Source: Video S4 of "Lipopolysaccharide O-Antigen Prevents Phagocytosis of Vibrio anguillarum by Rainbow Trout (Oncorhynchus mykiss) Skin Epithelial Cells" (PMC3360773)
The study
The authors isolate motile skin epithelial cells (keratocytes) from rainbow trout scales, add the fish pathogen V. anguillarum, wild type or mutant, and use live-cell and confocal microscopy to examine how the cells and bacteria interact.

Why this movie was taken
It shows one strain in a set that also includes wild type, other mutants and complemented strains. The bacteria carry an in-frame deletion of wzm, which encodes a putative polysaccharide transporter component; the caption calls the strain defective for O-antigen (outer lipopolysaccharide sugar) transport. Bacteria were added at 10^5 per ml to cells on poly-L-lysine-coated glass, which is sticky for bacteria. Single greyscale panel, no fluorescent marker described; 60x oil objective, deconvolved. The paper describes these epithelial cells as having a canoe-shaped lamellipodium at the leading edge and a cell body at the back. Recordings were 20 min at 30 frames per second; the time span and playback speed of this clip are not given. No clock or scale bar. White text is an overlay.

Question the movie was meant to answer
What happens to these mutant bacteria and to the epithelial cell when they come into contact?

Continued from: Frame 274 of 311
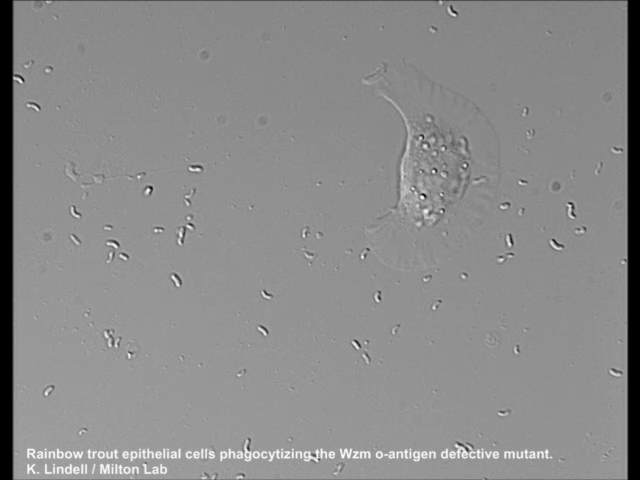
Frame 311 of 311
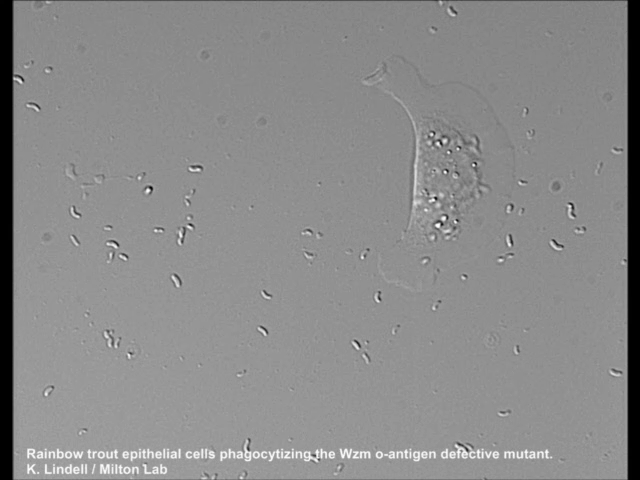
The keratocyte makes a late capture as its crawling runs down. Granules and the rear border advance until about frame 290-295 and then hold almost still to the end. The sheet stays attached at the glass-bound object, leaving a notched neck between it and the bulging front; that hold may contribute to the stall, but no force is shown. The rear border straightens as tension would predict.

The lower lamella spreads over the rod at its margin. The rod first stays put, then pivots and moves inward as the edge spreads outward, probably by coupling to retrograde actin flow; it stops short of the body. The front rod overtaken earlier hardly moves; the body reaches it. Another rod turns upright as the leading edge arrives, so it is only contacted.

The compact rod held at the upper body edge gives the strongest hint of uptake: it dims at frame 299 and is gone from view by 307, while bacteria on the glass stay sharp and none is seen leaving. It may have been enclosed or drawn under the body, but could have lifted out of focus. Far behind, the strand by the abandoned rod fades almost to nothing, yet the rod remains, strengthening the case that glass holds it.

Overall, this O-antigen transport mutant is repeatedly bound, transported and retained, but no closing cup is visible; membrane or confocal imaging would be needed.

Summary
A trout keratocyte crawls by pushing out an actin-driven lamellipodium while contraction and adhesion release bring its body along; its sheet also handles bacteria. Times are frame numbers: elapsed time is unknown, and more than a quarter of frames 90–200 are repeats, so speeds per frame are not comparable.
- Frames 1–26: the cell draws a first rod inward across its lamella and starts to crawl.
- Frames 46–166: it stretches between two lobes, carries bound rods and captures another (121–142). Its front meets a large glass-bound object (about 128).
- Frames 166–200: the smaller lobe collapses (about 178). The body recoils and absorbs its tail, leaving a strand and a rod on the glass.
- Frames 200–311: the cell rebuilds a canoe-shaped front and collects more rods, then nearly stalls after about 295. One captured rod fades from view (299–307).

Inward movement against the direction of spreading suggests coupling to retrograde actin flow, which carries beads bound to fibroblast lamellipodia toward the nucleus (PMC5299216). In keratocytes the actin network can be almost stationary over firmly adhesive surfaces (PMC3086868), so retracting folds remain possible; body advance also closes gaps. Some contacts fail, probably where the glass holds better.

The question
Partly answered. The *wzm* mutant rods bind the keratocyte, are often pulled across its lamella (4–14, 121–142, 187–192, 219–235, 250–266, 290–311) and mostly stay with the moving body. Some are only touched, pivoted, pushed ahead (187–210) or left behind (178–192). The keratocyte shows no obvious damage, and its late halt has no visible cause. Phagocytosis, the caption's claim, is plausible: the best candidate is the rod lost from view at 299–307. However, no closing cup is visible, refractile bodies exist in frame 1, and at least one rod that blurred into the body (58–110) later reappeared sharp. In the companion wild-type movie, the lamella also meets rods, but some ride its leading edge, are left at its side, or stay put beneath it. One clip per strain, without counts or labels, cannot establish what O-antigen loss changes.

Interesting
1. The keratocyte clears its path. All five rods well inside the strip swept by the body are gone from their places by 311, while nearly all rods outside it remain. The wild-type movie shows similar clearing, so a clean track does not mean phagocytosis. Confident about the clearing, unsure of the rods' fate. Test: fluorescent bacteria, with antibody labelling outside ones before permeabilization, plus actin inhibition.

2. A glass-bound object may anchor and shape the cell. It lies on bare glass in frame 1; the margin is notched by it from about 128 and remains attached in 311, stretched into a neck. Its position is certain; its identity (large bacterium, aggregate or debris) and causal role, including in the final stall, are guesses. Test: adhesion and traction imaging, or cutting the neck by laser.

3. Refractile bodies are a poor measure of uptake here. Fewer sharp ones are visible after the body rounds up (166 to 200), and there is no clear net gain by 311, so visibility follows body shape and focus. Confident that counting them cannot settle uptake. Test: confocal stacks with membrane and lysosome dyes, with wild type, complemented and bacteria-free controls.

